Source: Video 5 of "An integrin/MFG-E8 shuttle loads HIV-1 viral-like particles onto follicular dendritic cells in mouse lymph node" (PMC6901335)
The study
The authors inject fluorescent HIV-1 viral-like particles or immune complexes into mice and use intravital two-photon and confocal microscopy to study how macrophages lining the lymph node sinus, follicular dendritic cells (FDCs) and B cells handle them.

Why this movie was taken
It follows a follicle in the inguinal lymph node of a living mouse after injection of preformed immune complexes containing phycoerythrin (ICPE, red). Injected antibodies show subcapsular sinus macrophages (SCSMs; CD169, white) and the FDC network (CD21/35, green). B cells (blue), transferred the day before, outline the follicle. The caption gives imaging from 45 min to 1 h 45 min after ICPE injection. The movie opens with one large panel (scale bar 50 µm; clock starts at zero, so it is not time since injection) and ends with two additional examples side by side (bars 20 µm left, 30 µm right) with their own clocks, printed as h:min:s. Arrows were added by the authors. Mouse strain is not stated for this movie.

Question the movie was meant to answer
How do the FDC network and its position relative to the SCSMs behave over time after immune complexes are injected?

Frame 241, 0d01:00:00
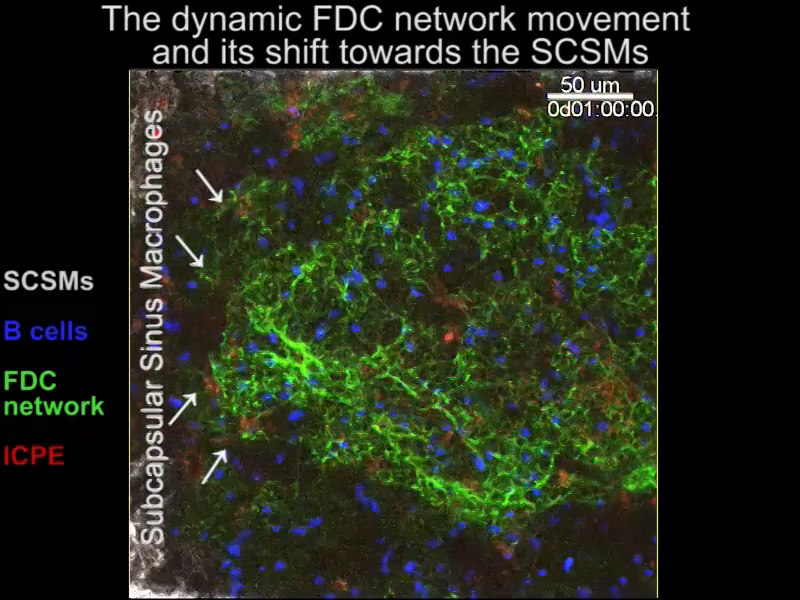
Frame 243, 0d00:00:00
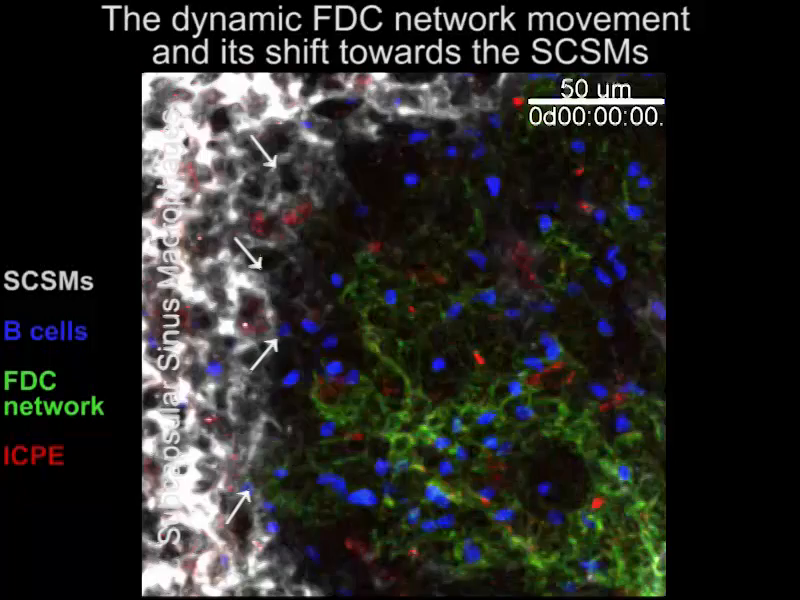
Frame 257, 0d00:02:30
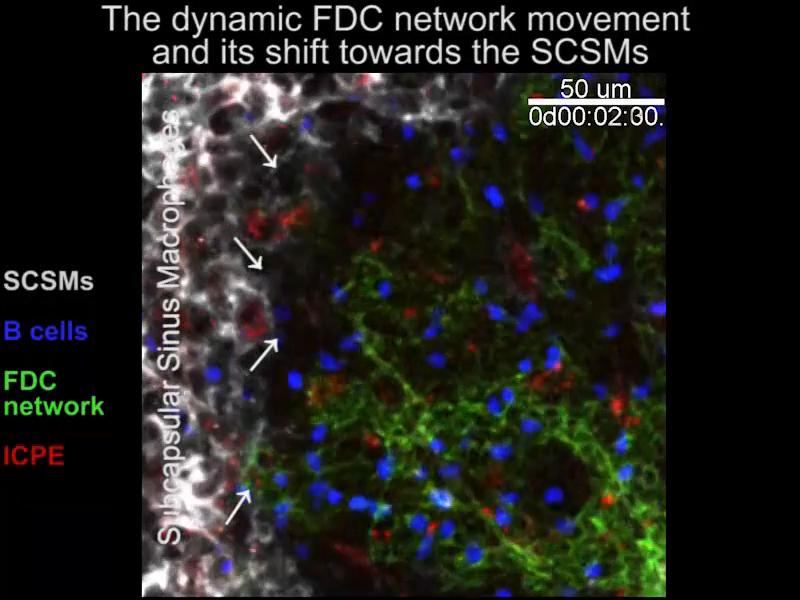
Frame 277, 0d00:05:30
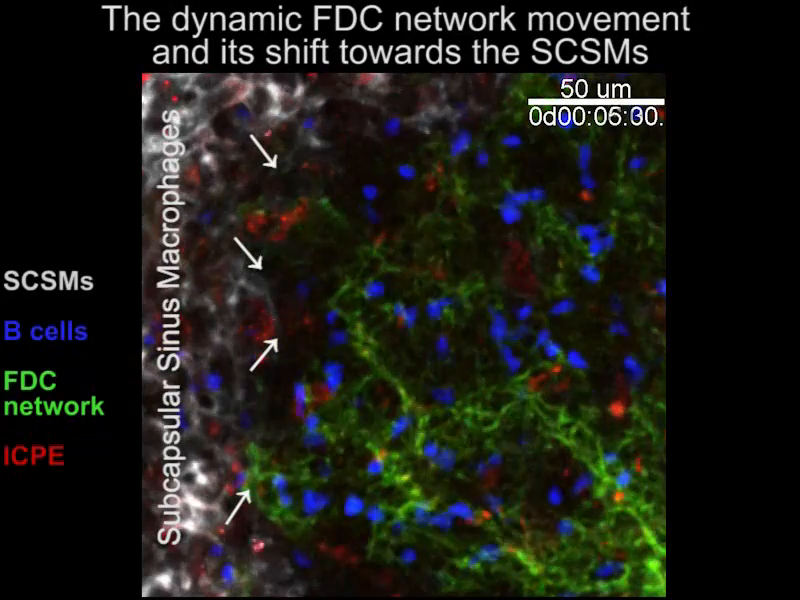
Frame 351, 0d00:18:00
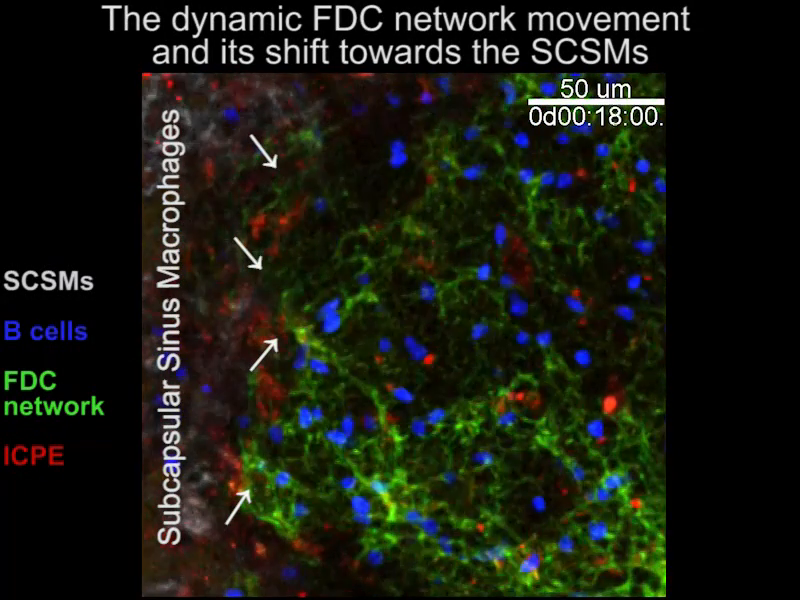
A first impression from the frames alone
An antigen-filled body travels out of the mesh toward the macrophage rim, then stops and elongates along it. Seen: this ICPE body starts within or at the tip of the mesh, moves roughly 20 µm rimward in about the first 18 min, then stays near one place to the end of the hour. It changes from broad to narrow, elongated parallel to the rim, and FDC processes outline its rimward side from about 18 min. Deep ICPE spots do not make this rimward move. Established: models of antigen transport usually run from SCSM inward. Inference: an antigen-bearing phagocyte may move outward and dock at the follicle edge, possibly towing or being towed by the FDC bundle. Local tissue deformation could carry both.

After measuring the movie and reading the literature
Antigen-laden body shifts outward with the follicle mesh
In one recording of a living mouse lymph node, a cell-sized body full of injected antigen shifts about 24 µm outward, in projection, to the edge of the follicle in 16–18 minutes and stays there, so one of the targets that the follicle's support network seems to approach is itself changing position.

The decisive test, depth, cannot be run on this rendered movie; what follows is about projected position, in one recording.

The authors followed how the network of follicular dendritic cells (FDCs) shifts toward sinus macrophages after immune complexes arrive. The first reader noticed a cell-sized, antigen-filled body at the mesh edge shifting too. It does. Its centre moves 23-25 µm rimward, half by about 8 min and nearly all by 16-18 min, then stays within about 1 µm to the end of the hour while narrowing parallel to the rim. Rim clusters and two deep bodies move 5 µm or less, so this is not stage drift. In the wide view of the same recording, 2 of 9 bodies followed for the full 18 min move more than 15 µm rimward. One deeper object also goes rimward, contrary to the first reader.

A strand just above makes almost the same excursion, 22-25 µm. Mesh patches around the body move only 7-10 µm and later drift back while the body stays. During the move the body is two-lobed around a B cell, its front advancing before its rear, as a crawling cell might. Nearby B cells show no net rimward drift then, though the same measure finds a later inward one; its synthetic validation failed to return. I slightly favour a real outward move of an antigen-bearing cell. Crawling, carriage and towing are untested, and which moves first depends on the strand measured.

The main rival is depth. CD169 signal falls steeply and its pattern changes early, the body's area doubles, one rim cluster's nearly doubles, and mesh displacement is broadly outward. A tilted cell passing through the imaged slab could mimic much of this. Bodies that hold position and size argue against it but do not settle it.

Repeat: in the end examples 4 of 22 spots moved more than 10 µm, 1 of them toward the upper-left rim, unchecked by eye. Videos 6 and 7 could not test it.

The paper reports the FDC shift. Figure 6B circles this same body as ROI 2 and plots FDC displacement "relative to SCSM" without showing a track of the target; supplement 1 stills show the body at successive positions. Supplement 2 was not opened. The opened literature describes stationary follicular macrophages, undirected FDC pulsation, or non-displacing antigen-bearing FDCs. What is left as new is small: one plotted target is not fixed in the image. The raw stacks and a carrier label would decide why.

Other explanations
1) Depth or field change: a tilted immobile cell and a tilted mesh sheet sliding through the imaged slab. Probability 0.36. For: CD169 rim brightness 141 to ~47 by ~13 min and pattern correlation 0.48 over 5 min early on; the body's area doubles; mesh displacement is outward in several directions, like a widening dome section; rimB's area also nearly doubles (760 to ~1,440 px). Against: several other bodies keep place and roughly constant area (rimA, deep dim); loss of white may be partly bleaching, which the movie cannot separate.
2) Local tissue deformation carrying body and mesh. Probability 0.11. For: same minutes, same sign, and an equal excursion of the strand above. Against: unequal vectors nearby, no B-cell drift, the body does not return with the nearby mesh.
3) Two bodies, one fading as the other appears. Probability 0.05. For: two lobes at 2-9 min. Against: lobes look connected and the centroid moves smoothly.
4) Stage drift or splice: excluded by static landmarks and even frame-to-frame differences.

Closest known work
Nearest: PMC6901335 (opened): same recording; reports the FDC shift. Left as new: only that one circled ICPE target itself changes position by ~24 µm in projection over the same minutes.
PMC7614509 (opened, passages): follicular CD169-lineage macrophages, some just beneath the sinus; tingible body macrophages stationary by intravital imaging; cites possible inward SCSM displacement. Same: candidate carrier. Differs: no outward travel of the cell body.
PMC9643435 (opened, passages): human tissue, FDC optical flow ~0.27 µm/min, undirected, pulsative. Differs: no antigen-bearing body, not directed.
PMC4358226 (opened, passages): tumour-antigen-positive FDC structures change dendrite shape but do not displace.
PMC9072412 (abstract only): memory B cells travel to the sinus; different cell.
A last search on motile immune-complex-bearing cells was refused for lack of calls.

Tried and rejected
Depth test: cannot be run on the rendered movie. Carrier identity: no label. Global drift: rejected. Towing order: unresolved, depends on strand. "Deep spots never move": rejected by one deeper object. B-cell bulk-flow control: run, but its synthetic-shift validation returned nothing; it rests on the later inward drift it detected. White rim edge as a depth gauge: unusable, because bleaching, text and depth are mixed. Wide-view registration: one attempt failed, redone: scale 0.62, same offset at three times, match 0.54-0.63, so the wide view is the same recording, not a replicate. End-example blob tracking: no visual check, includes spots on text. Video 7 pertussis panels: too coarse.

